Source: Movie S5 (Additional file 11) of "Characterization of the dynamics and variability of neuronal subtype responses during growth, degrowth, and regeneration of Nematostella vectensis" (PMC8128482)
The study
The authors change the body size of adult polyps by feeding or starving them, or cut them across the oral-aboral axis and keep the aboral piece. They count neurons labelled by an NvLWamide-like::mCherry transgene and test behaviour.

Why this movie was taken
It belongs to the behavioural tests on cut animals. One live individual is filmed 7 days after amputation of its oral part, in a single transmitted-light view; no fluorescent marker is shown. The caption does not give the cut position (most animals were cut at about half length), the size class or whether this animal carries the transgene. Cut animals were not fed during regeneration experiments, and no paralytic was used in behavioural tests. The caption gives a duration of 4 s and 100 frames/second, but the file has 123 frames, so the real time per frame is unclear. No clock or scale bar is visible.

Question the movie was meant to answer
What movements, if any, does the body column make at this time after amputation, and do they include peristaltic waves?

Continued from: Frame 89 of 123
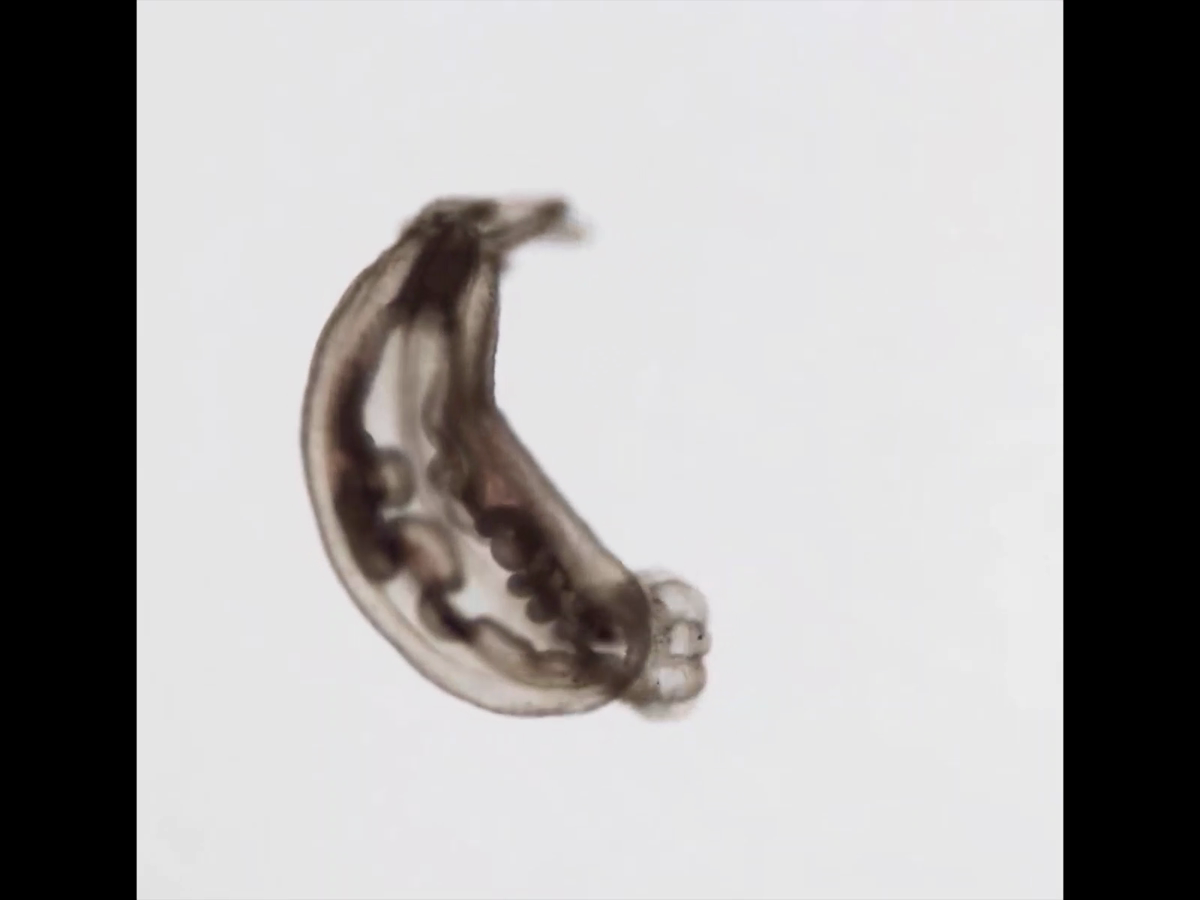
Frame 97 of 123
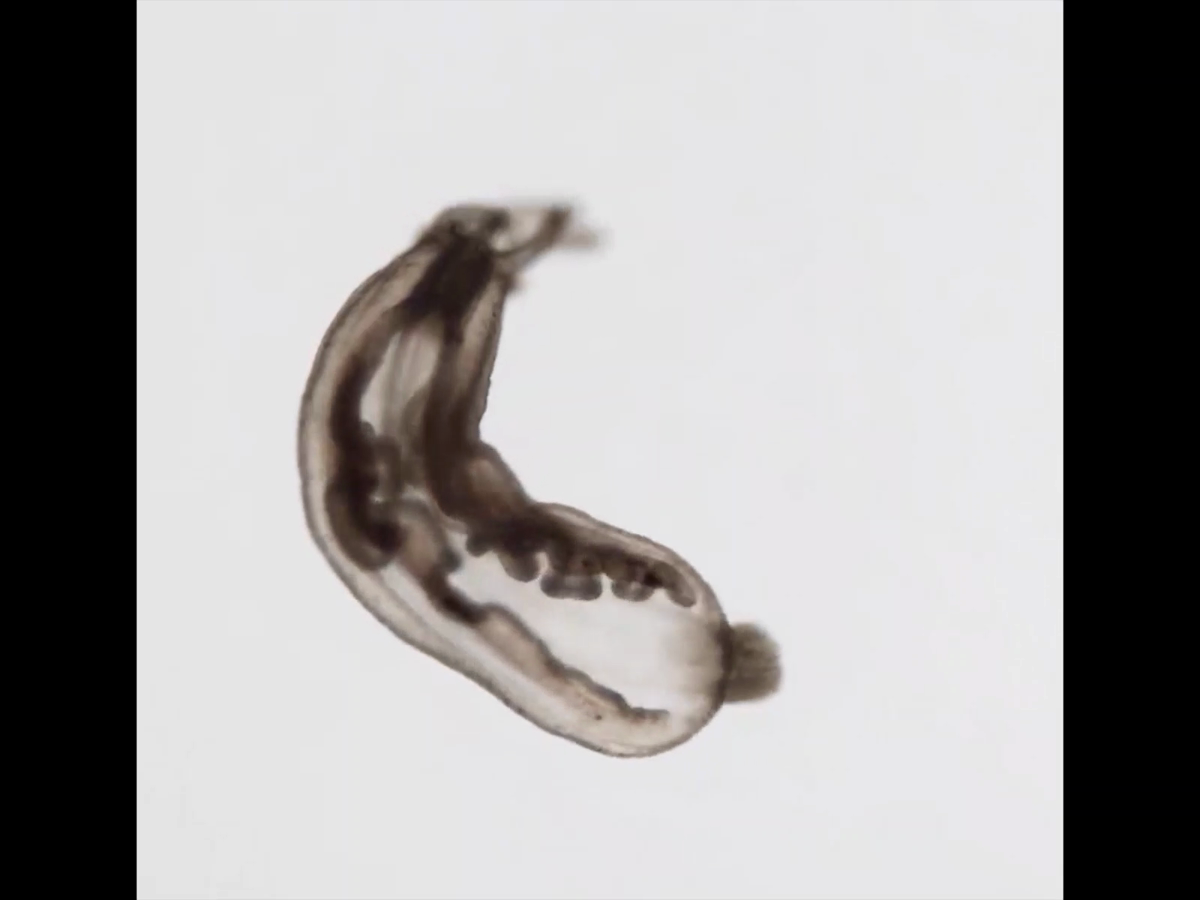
The third wave ends by closing the physa into a short, opaque stub. After a brief near-pause, its lobes lose their clear pockets almost together, then the stub narrows more gradually, probably as ring muscle gathers the bunched wall. A faintly streaked shadow continues from it into the column, perhaps parietal muscles converging on the stub or physa wall drawn slightly inward.

Just oral to it, the relaxed column swells and its mesenteries swing apart, opening the slit of the last note into a broad chamber. The physa holds little fluid by then, while the gap behind the pharynx shrinks and the mid-column narrows, so fluid probably also arrives from the oral side.

The inner wall folds at mid-column but rounds out again farther aborally, and late on the outer wall flattens and dips slightly opposite. A fourth ring contraction is thus likelier than at frame 89, though its travel is unproven. Similar stages at frames 19, 58 and 97 suggest a nearly regular cycle.

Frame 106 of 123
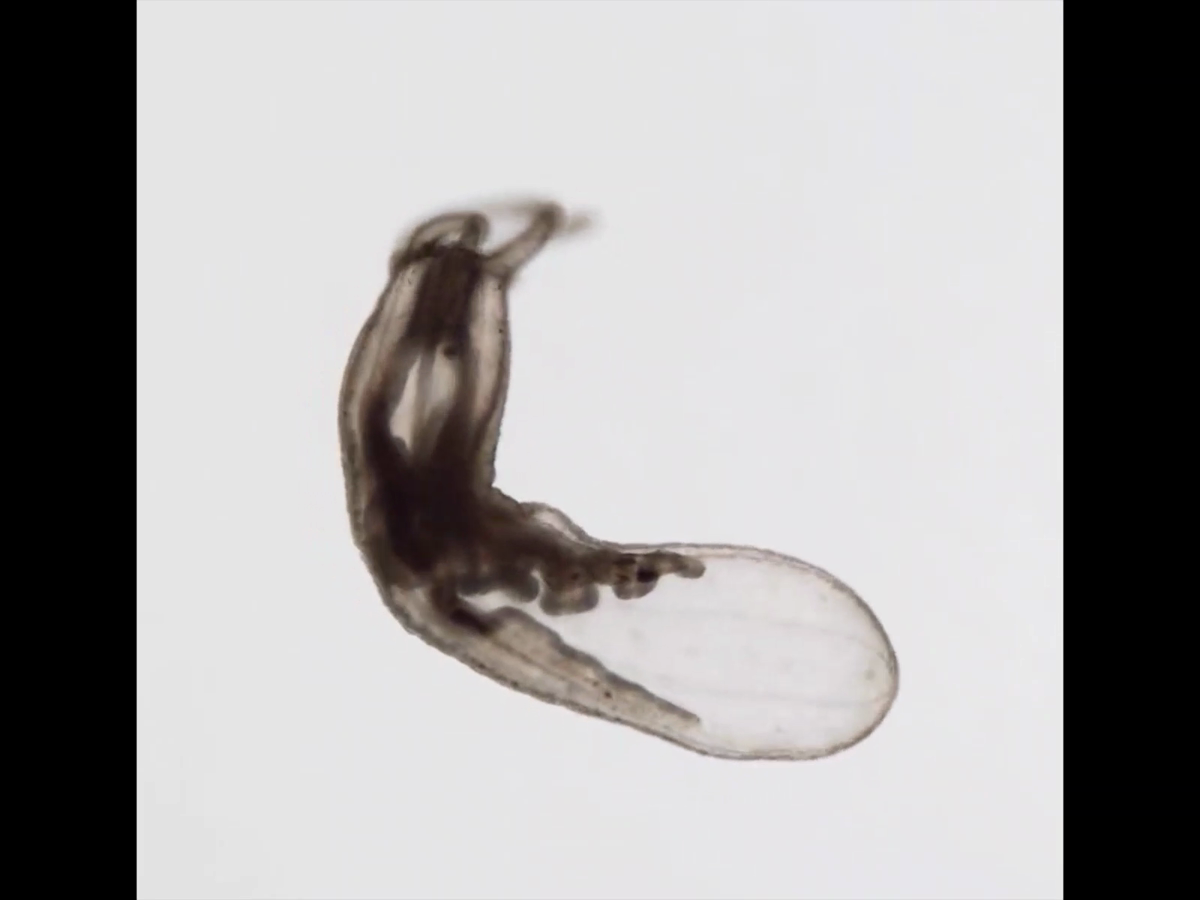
The regenerate relaxes and refills its physa a third time while a new contraction builds in the column. The stub opens from its oral edge, shrinking to a cone, then to a small cap that disappears last. The streaks converging on it spread into the lengthwise lines of the smooth, distended wall, so the shadow at frame 97 was more probably mesentery attachments with parietal muscle than infolded physa.

The broad chamber merges with the reopening physa, while the mesentery tips beside it stay nearly in place. Column fluid probably inflates both: the outer wall flattens and wrinkles, the mid-column narrows markedly and its loops crowd into one dense mass.

The inner fold shifts modestly away from the head, and the wall oral to it lengthens and begins to round out. A fourth ring contraction is thus probably under way, though the outer wall has no clear travelling notch yet. The body resembles frame 70, 36 frames earlier, supporting a nearly regular cycle.

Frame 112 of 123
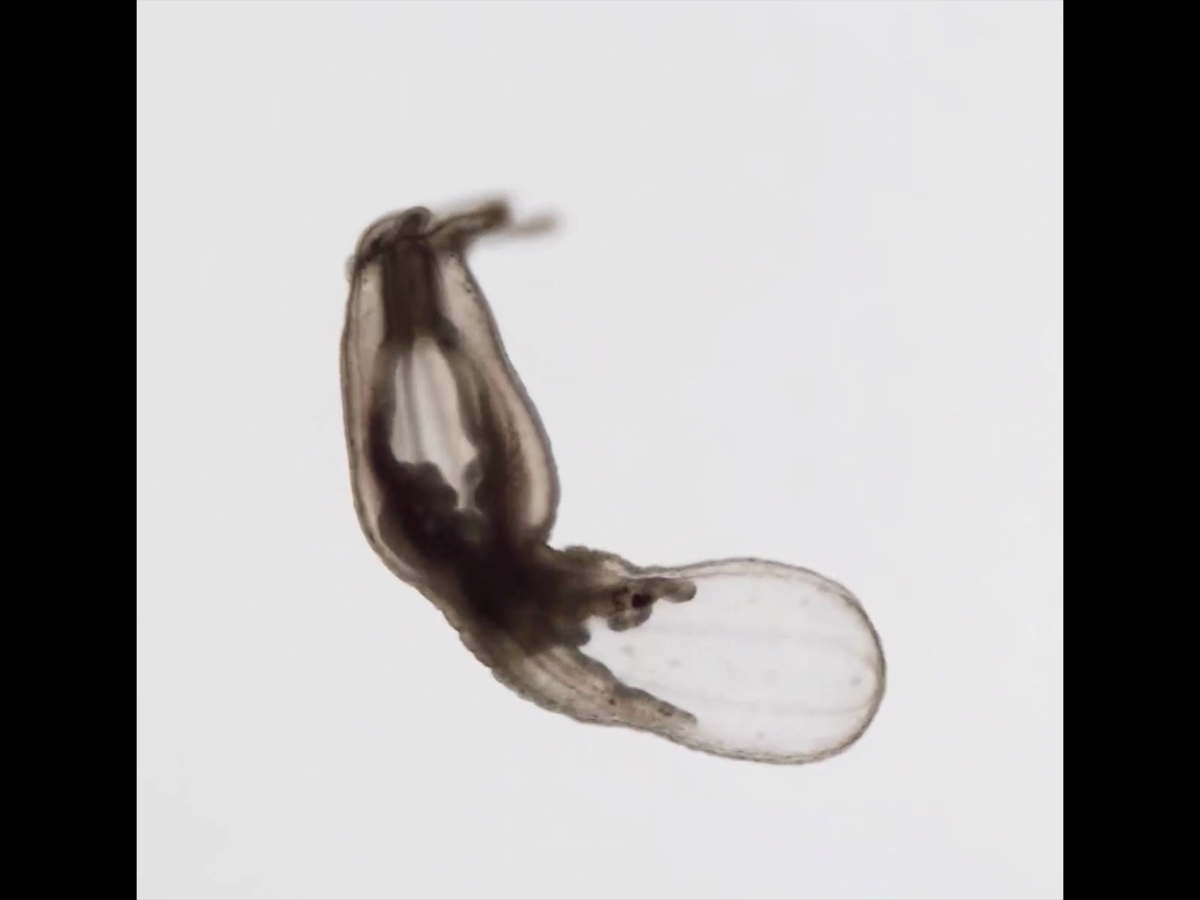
The regenerate is sending a fourth peristaltic wave aborally, confirming what frame 106 only suggested. The inner fold moves toward the physa, and the outer wall draws in opposite it as its wrinkled stretch shifts aborally, so ring muscle is probably again being recruited on both sides.

Ahead of the fold, the small clear blister under the inner wall shrinks and becomes an opaque, wrinkled patch, probably as its fluid is pressed out and the wall bunches. The slit between the mesentery loops there also closes.

Orally, the column relaxes and its inner wall bulges smoothly. The gap behind the pharynx widens, then extends as a notch between the loops, probably as fluid from the contracting mid-column enters. The physa shortens only slightly and its mesentery tips keep their arrangement, so most of its fluid remains.

The bend opens and the head swings outward with the column. The stage resembles frame 77, 35 frames earlier, supporting repeated, nearly regular waves.

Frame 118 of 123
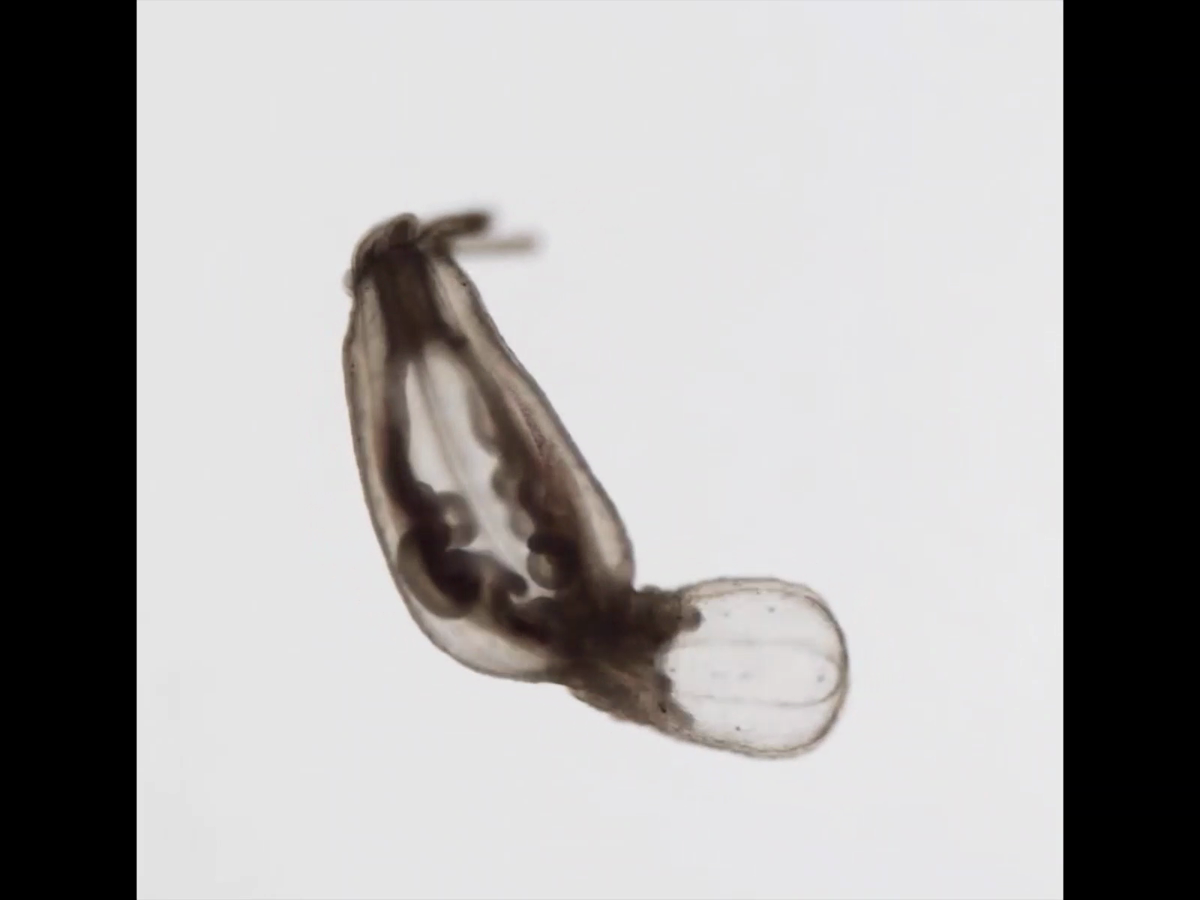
The fourth wave carries its contraction ring from mid-column to the oral edge of the physa. The inner crease and outer wall close in together, and the outer wrinkled stretch gathers into a short patch ahead of a new notch, so ring muscle is probably again being recruited in sequence.

Just behind the notch the outer wall smooths and bulges, and a clear pocket opens beneath it and grows steadily. Meanwhile the dense mesentery mass splits: a small window appears, enlarges and joins the gap behind the pharynx, leaving rounded loops. This opening starts while the physa is still nearly full, so fluid from the contracting mid-column probably fills it first and physa fluid adds later.

The physa shortens most late in the interval, its mesentery tips bunching at the waist. Its tip also draws back and its lengthwise lines sharpen, so parietal muscles may be helping, although the body also shifts. The stage resembles frame 82, 36 frames earlier, in keeping with the near-regular cycle.

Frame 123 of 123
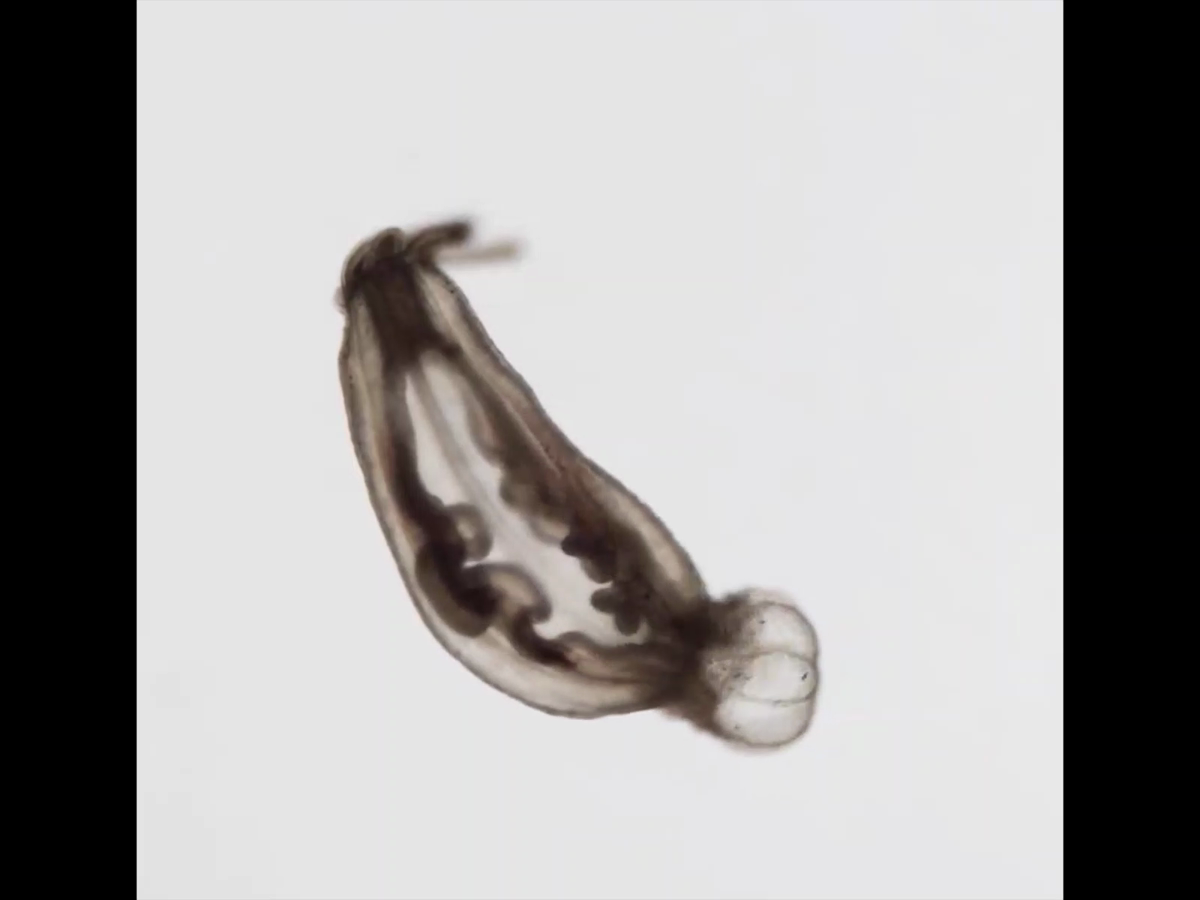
The fourth wave drives its ring into the physa and squeezes it from the oral edge. The physa shortens steadily by about half while narrowing less, and its wall bunches there into fine ridges parallel to the ring, so ring muscle is probably again recruited row by row, with lengthwise compression. As it empties, the wall bulges into lobes between the lengthwise lines, supporting restraint by the mesentery attachments.

Mesentery tips packed in the waist come free on its oral side as separate rounded loops, while the clear chamber behind the pharynx extends down to the ring. Wall relaxation and displaced fluid probably release them together. The bend opens further, but the inner wall already dips slightly at mid-column, perhaps the next contraction.

The movie ends before the physa empties. It shows four aborally travelling waves about 34–41 frames apart, so this regenerate does perform repeated peristalsis seven days after amputation. One animal, without a comparison or reliable clock, cannot show whether its rate or strength is normal.

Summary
The regenerate works as a fluid-filled muscular tube. Ring muscle, probably coordinated by the nerve net, contracts in sequence toward the aboral end, while the wall behind relaxes and refills. The first wave was already under way at frame 1, was squeezing the physa by about frame 7, had nearly emptied it by frame 13 and collapsed it by frame 19. The physa had refilled by frame 31. The second wave tightened in place until about frame 38, entered the physa at frames 41–45 and closed it by frame 58. The third began to travel by frames 73–77, had lobed the physa by frame 89 and closed it by frame 97. The fourth was evident by frames 106–112 and was still squeezing the physa at frame 123. Comparable stages recur about every 34–41 frames.

Displaced fluid probably moves orally within the gut. Chambers open between the mesenteries as the physa shrinks, and the body's total volume, estimated from its outline as if round, does not fall overall while each wave closes the physa, although the physa holds a fifth or more of that volume. Little therefore leaves by the mouth, or by the aboral pressure valve described in other work (PMC13089338). Column contraction then probably helps reinflate the relaxed physa. The mesentery loops crowd and separate each cycle, while the body bend tightens and opens, more widely by the end.

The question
Yes: the column makes peristaltic waves seven days after amputation. Paired constrictions on both sides travel aborally in frames 1–19, 31–58, 70–97 and 106–123, the last incomplete. Frames 41–45 and 77–89 show the travel best, because the waist moves from the column into the physa while the wall behind it relaxes. The column also bends, and probably shortens on its inner side; the head is mostly carried along, and the whole animal slides slightly around frame 83.

The movie answers clearly for this animal. It does not give real speed or frequency. Taken literally, 100 frames/second would put waves under half a second apart, whereas untreated intact polyps were reported to make at least one wave per minute (PMC6825365), so the caption rate is probably a playback setting. Without a reliable clock or an uncut animal filmed the same way, the movie cannot show whether the waves are normal. Nor does it show which neurons are needed; blocking nicotinic receptors suppresses such waves in intact polyps (PMC6825365).

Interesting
1. Visible waves begin at mid-column, not in the rebuilt head, and the inner fold reappears there before the physa reopens (frames 19, 58, 97). The first clear waist lay about 0.6, 0.5 and 0.4 of the way from head to tip in waves two to four, so the start may be creeping oralward, or changing body shape may shift it. Initiation may lie in older tissue, so the waves need not show that the new head is integrated. Its meaning is a guess, since the cut position is unknown. Mark the cut edge, image muscle calcium, and film from day 0, with and without the regrowing head.

2. The physa bulges into lobes between lengthwise lines in every wave (starting near frames 10, 46, 83 and 120). Mesentery attachments and parietal muscles probably restrain the wall; passive folding could add to this. Such lines are also visible in an uncut animal of the same study, so they are normal anatomy. Label muscle, and ablate single attachments.

3. The unfed animal repeatedly crowds and spreads its mesenteries, which probably stirs gut fluid and could redistribute stored nutrients during regeneration. The movement is clear; the benefit is speculative, though peristalsis is thought to aid digestion in fed polyps and the mesenteries store lipid (PMC8534814). Track fluorescent beads in the gut, then compare nutrient spread and regrowth with peristalsis blocked.

